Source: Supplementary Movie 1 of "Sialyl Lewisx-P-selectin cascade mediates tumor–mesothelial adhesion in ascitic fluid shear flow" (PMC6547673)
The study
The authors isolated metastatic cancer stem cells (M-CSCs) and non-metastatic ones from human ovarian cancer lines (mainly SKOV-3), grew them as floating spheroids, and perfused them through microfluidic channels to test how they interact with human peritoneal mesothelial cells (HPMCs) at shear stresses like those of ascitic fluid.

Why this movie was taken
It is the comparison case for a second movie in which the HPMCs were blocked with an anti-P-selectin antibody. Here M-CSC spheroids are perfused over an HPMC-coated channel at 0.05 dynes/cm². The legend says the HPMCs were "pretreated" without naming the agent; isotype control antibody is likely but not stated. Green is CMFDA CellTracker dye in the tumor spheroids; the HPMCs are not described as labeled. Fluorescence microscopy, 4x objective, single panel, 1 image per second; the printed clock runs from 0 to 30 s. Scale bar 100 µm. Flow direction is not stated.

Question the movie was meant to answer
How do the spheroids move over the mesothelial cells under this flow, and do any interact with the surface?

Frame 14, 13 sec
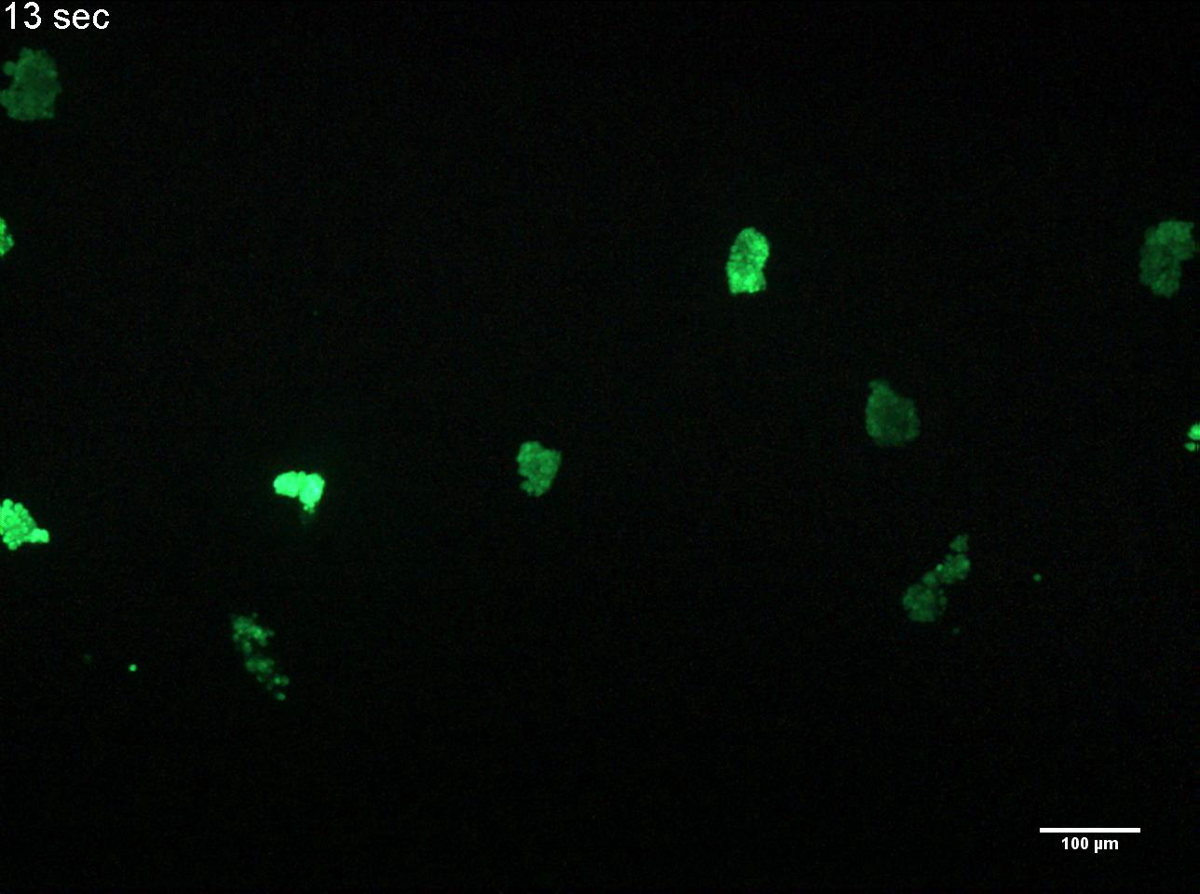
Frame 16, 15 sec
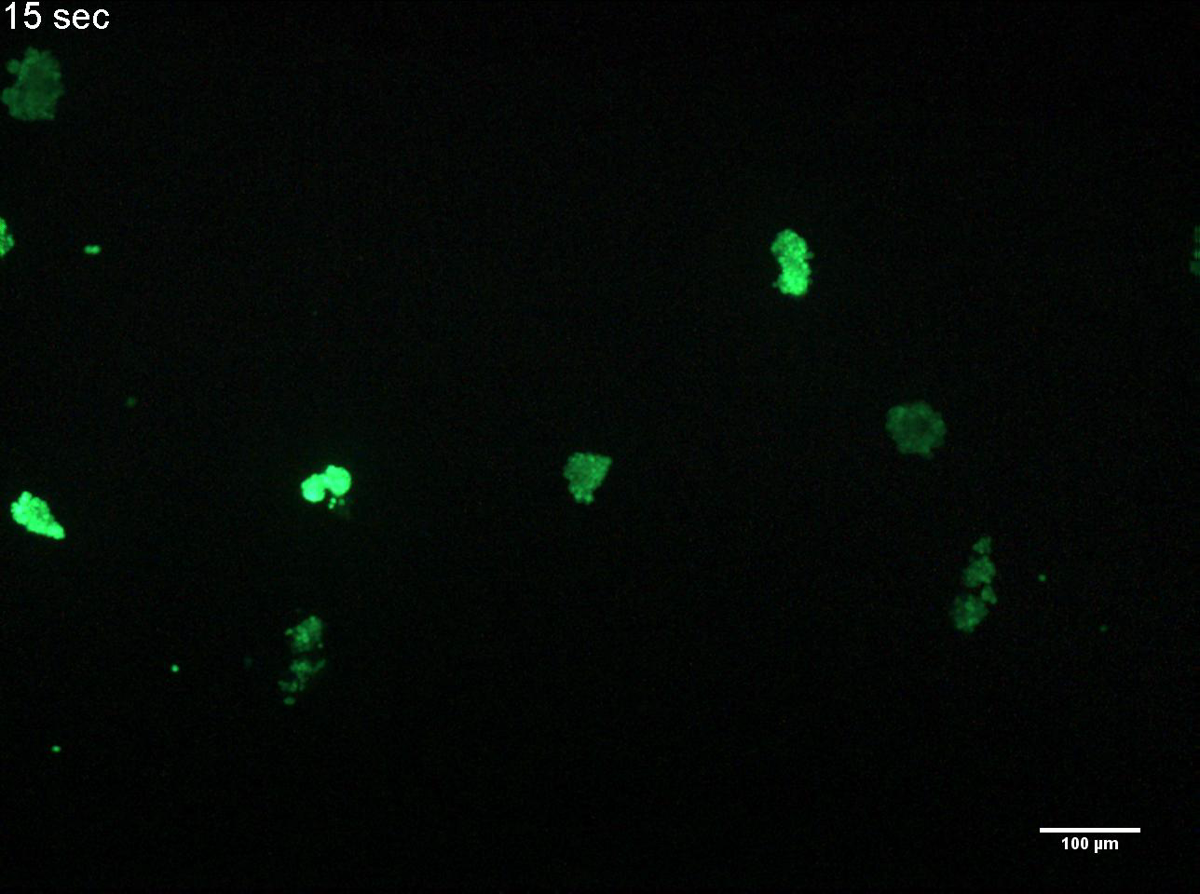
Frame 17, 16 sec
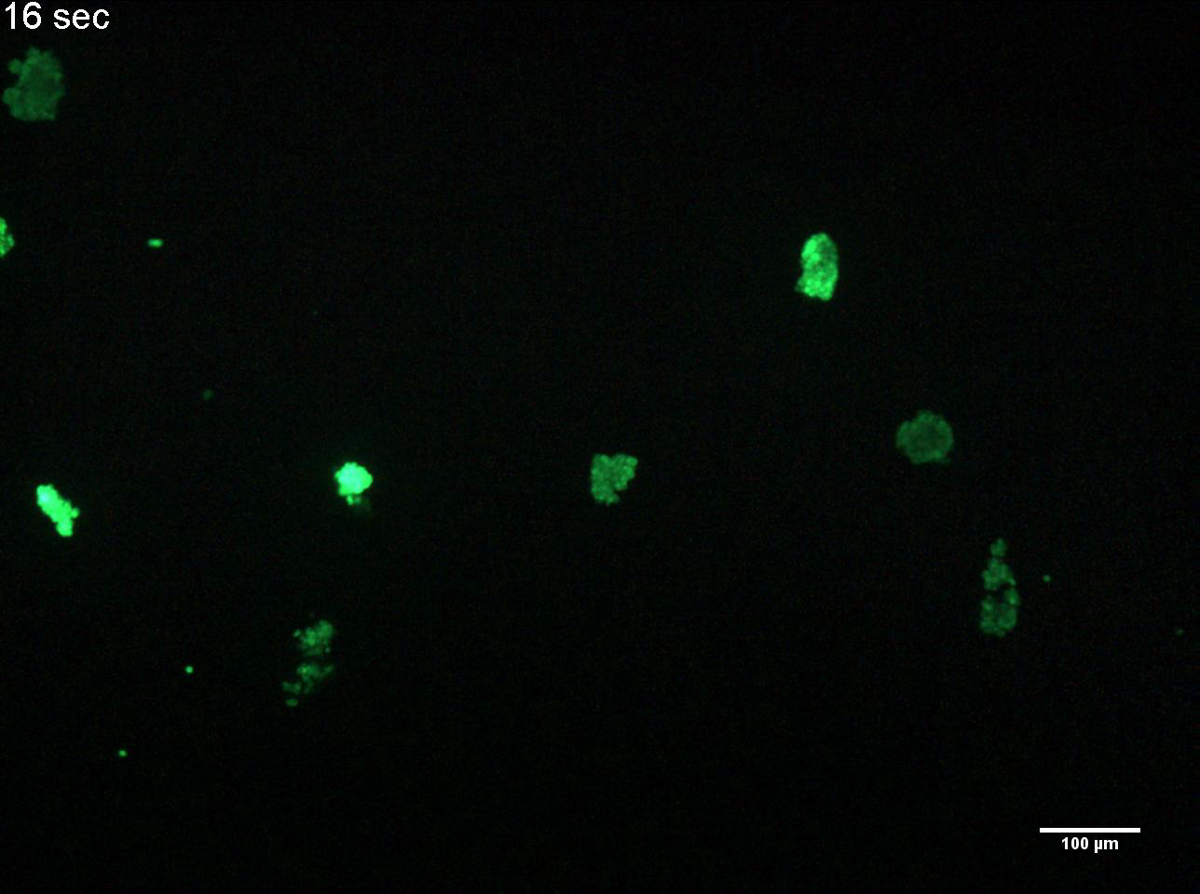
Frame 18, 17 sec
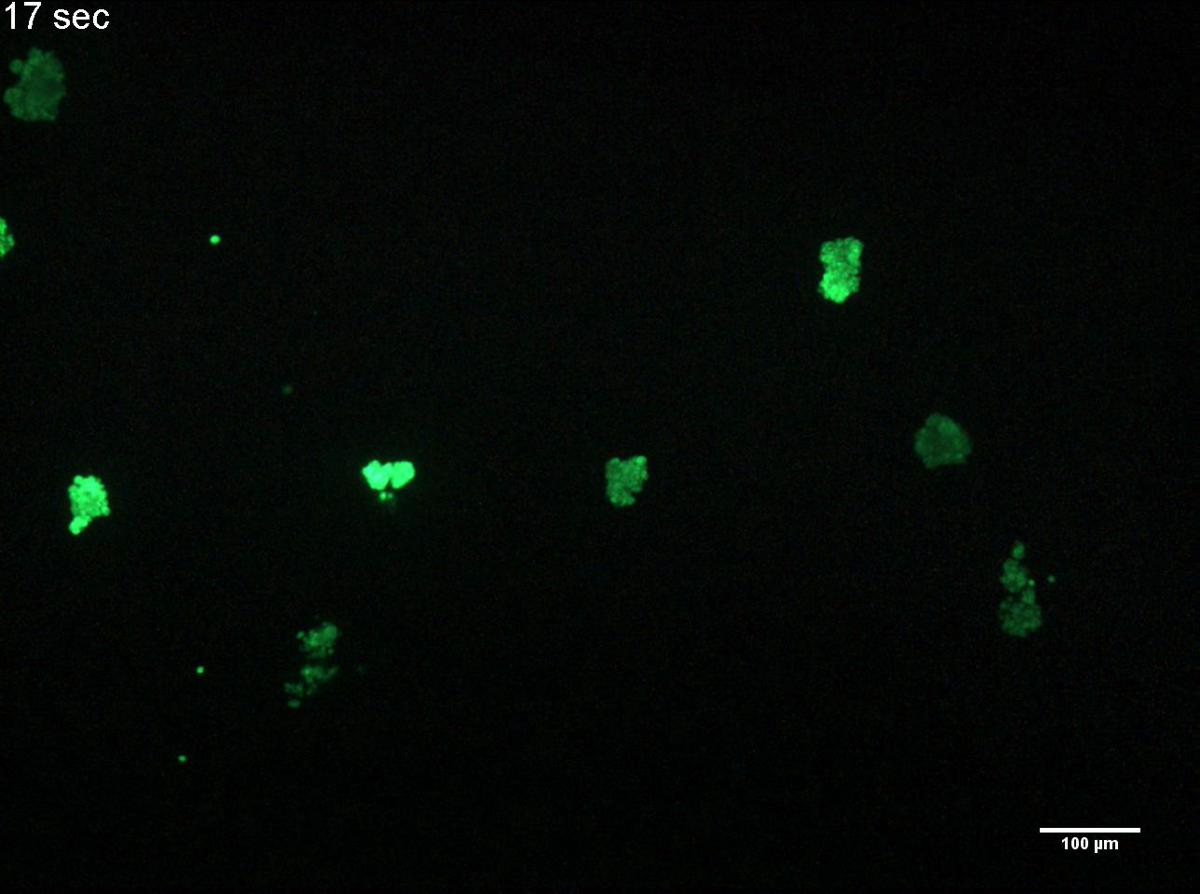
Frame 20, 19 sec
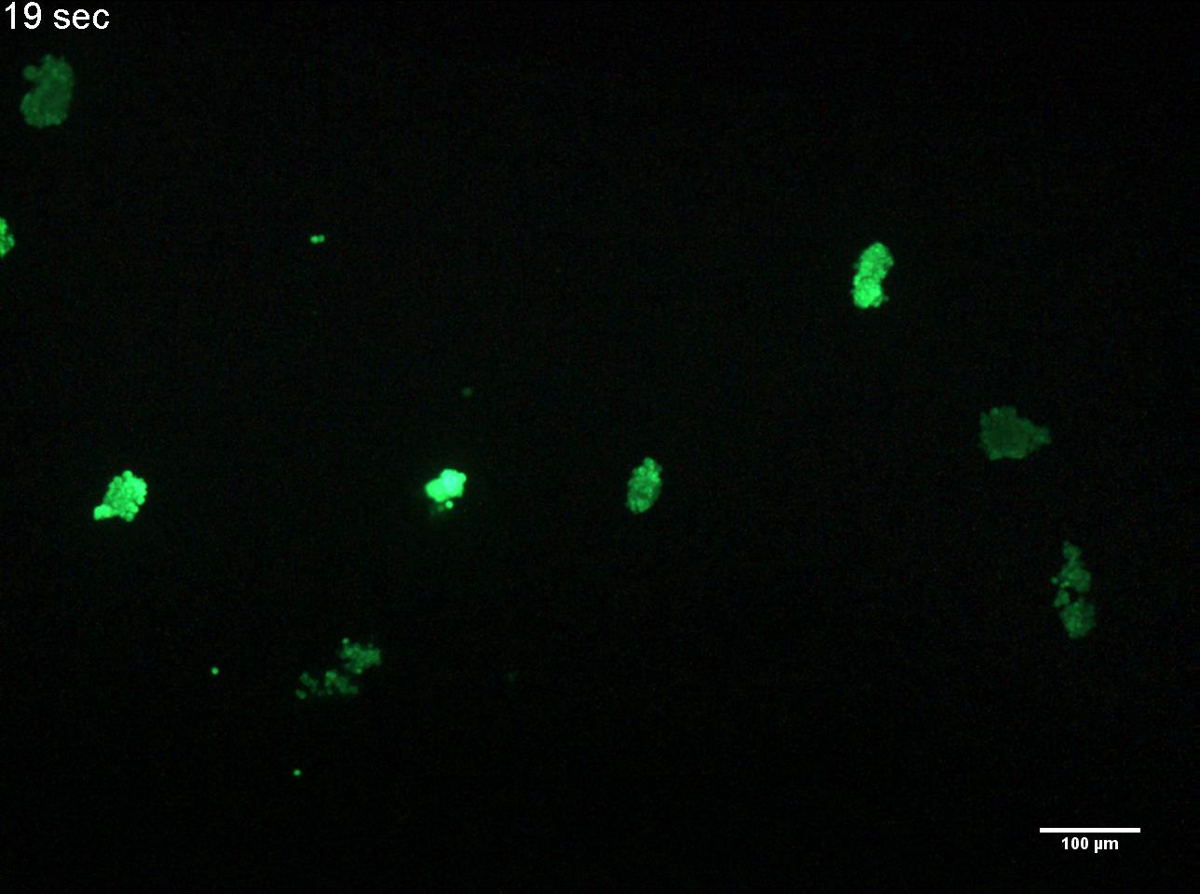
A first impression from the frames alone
A lobed spheroid stalls with its lobe pointing along the flow and moves off when the lobe swings over. Seen: the follower creeps at about 13-16 s with its lobe at the front, moves off at 16-18 s as the lobe passes to the rear, stalls at 18-22 s with it at the rear, moves at 22-25 s as it returns to the front, stalls at 25-28 s, then moves again at 28-30 s. Stalls run at roughly 3-12 µm/s and swings at roughly 20-35 µm/s. Successive stall positions lie about 90-100 µm apart. Known: a free elongated body in shear also lingers flow-aligned and flips quickly. Inference: braking may depend on rotation phase, with most contact when the lobe lies flat. The notes treated these as separate brake and release events, but a repeating cycle means shape could produce pauses that look like random bond breakage. Only about two and a half cycles are visible.

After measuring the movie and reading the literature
Lopsided tumour clump rolls in stop-go steps
One lopsided clump of ovarian cancer cells, followed for about one and a quarter turns over lining cells in slow flow, nearly stopped each of the three times its lobe pointed along the flow and moved on as the lobe swung across.

What speaks against a wide claim comes first. The clear pattern is in 1 of 6 tracked spheroids of Movie 1, for about 1.25 turns. No test available here separates shape from bonds, and Movie 2, with P-selectin blocked, did not show the rule: 4 of 6 tracks have the opposite sign, including the longest.

In the one spheroid the first reader's description holds. The clump tumbles, its lobe going from the front to the rear and back while staying at one lateral edge. Its outline is about 60 µm wide when the lobe is aligned with the flow and 37 µm when it crosses. Speed alternates between 3-11 and 22-32 µm/s, with three of three slow spells at aligned phases: lobe in front, behind, in front. Mean speed is 8.8 µm/s aligned and 26.3 crossing, r = -0.75, with one fast aligned step as an exception. So short a track cannot reach p below about 0.06, and a locally normalised width test gives 0.07. Free debris, body-only tracking and a check of the skipped clock label rule out pump, centroid and timing artefacts.

A turn covers about 190 µm, and there are two stalls per turn, so the stalls lie half a turn apart. By inference the clump rolls with little slip, and its near-stops are too deep for free drift at the nominal shear. My preferred reading is that shape sets the timing and adhesion or friction the depth, at about 0.6 for this spheroid. Chance bonds, free tumbling and sticky patches remain possible.

Elsewhere support is mixed. In Movie 1, five of six bodies are relatively slower when wide, clearly in two; one has the opposite sign. On the Fc floor 4 of 5 bodies show shallow modulation without stalls. On P-selectin-Fc 1 of 3 does, modestly before its final arrest (-0.40). Sizes, cell sources and floors differ.

The source paper gives one rolling velocity per spheroid in Figs 2b, 3c, S1d and S3a; Figs 4 and 5 give adhesion percentages. I found no shape or rotation analysis, though I did not read every page. The principle is known: non-spherical malaria-infected red cells flip with oscillating speed (PMC6269544) and HL-60 dwell times repeat each turn (PMC5349612). What is left is one clear example in a tumour clump, worth testing with faster imaging of many shaped spheroids and matched blockade.

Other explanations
1. Chance catches and releases of bonds, unrelated to shape: about 0.15. For: only 2.5 half-turns; irregular slowing in D_mid and C_left; the leader is slow while edge-on at frames 24-26. Against: three of three stalls at aligned phases, half a turn apart.
2. Free hydrodynamic tumbling (Jeffery-like) with no adhesion: about 0.1. For: elongated bodies linger flow-aligned; bodies on the Fc floor show shallow modulation of the same sign. Against: near-stops of 3-4 µm/s and near no-slip rolling, though both comparisons use nominal shear.
3. Sticky patches on the clump rather than shape: about 0.1. For: known in HL-60 cells (PMC5349612). Against: two stalls per turn on opposite faces fit a flat shape more simply. Ligand is not imaged, so not excluded.
4. Sticky spots or ridges on the mesothelium about 100 µm apart: about 0.03. The layer is unlabelled; not testable.
5. Pump, timing or centroid artefact: about 0.02, excluded by debris and body-only tracking.
Caution: for any near-no-slip roller, speed and rotation rate are coupled, so 'stalls while not turning' is partly kinematic. The informative part is which phase the turning pauses at.

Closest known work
Nearest: PMC6269544 (opened at passages). Malaria-infected red cells over endothelium: non-spherical trophozoites flip with oscillating velocity, near-spherical schizonts roll almost steadily; simulation attributes this to shape. Same: shape-timed periodic speed during adhesive motion. Different: single deformable cells, other receptors.
PMC5349612 (opened at passages): rolling HL-60 cells have dwell times repeating each turn; it argues velocity variation is not bond randomness alone, discusses irregular shape, favours patchy adhesion. Different: round single cells, patches rather than shape.
PMC4474963 (opened at passages): simulated neutrophils with a pseudopod on P-selectin; side contact binds more than tip contact. Different: simulation, no periodic stalls in the passages read.
PMC6959371, PMC4084525 (openings only): adhesion models, not opened.
Left as new: the same kind of behaviour in one multicellular tumour clump on mesothelium.

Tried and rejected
Width-speed rule for every body in Movie 1: not supported. Plain correlation clear in 1 of 6; locally normalised test has the right sign in 5 of 6, clear in 2 of 6, and the follower itself at 0.07. The two tests disagree on the leader and B_right. Blockade test: Movie 2 came out without the rule, 4 of 6 tracks of opposite sign, but tracks are short or merging, clumps differ in size and the display is clipped. Pump pulsation, clock gap, lobe-driven centroid shift and overlapping cluster: rejected. Slip ratio in Movies 3 and 4: not attempted, bodies turn too fast for 1 image/s.

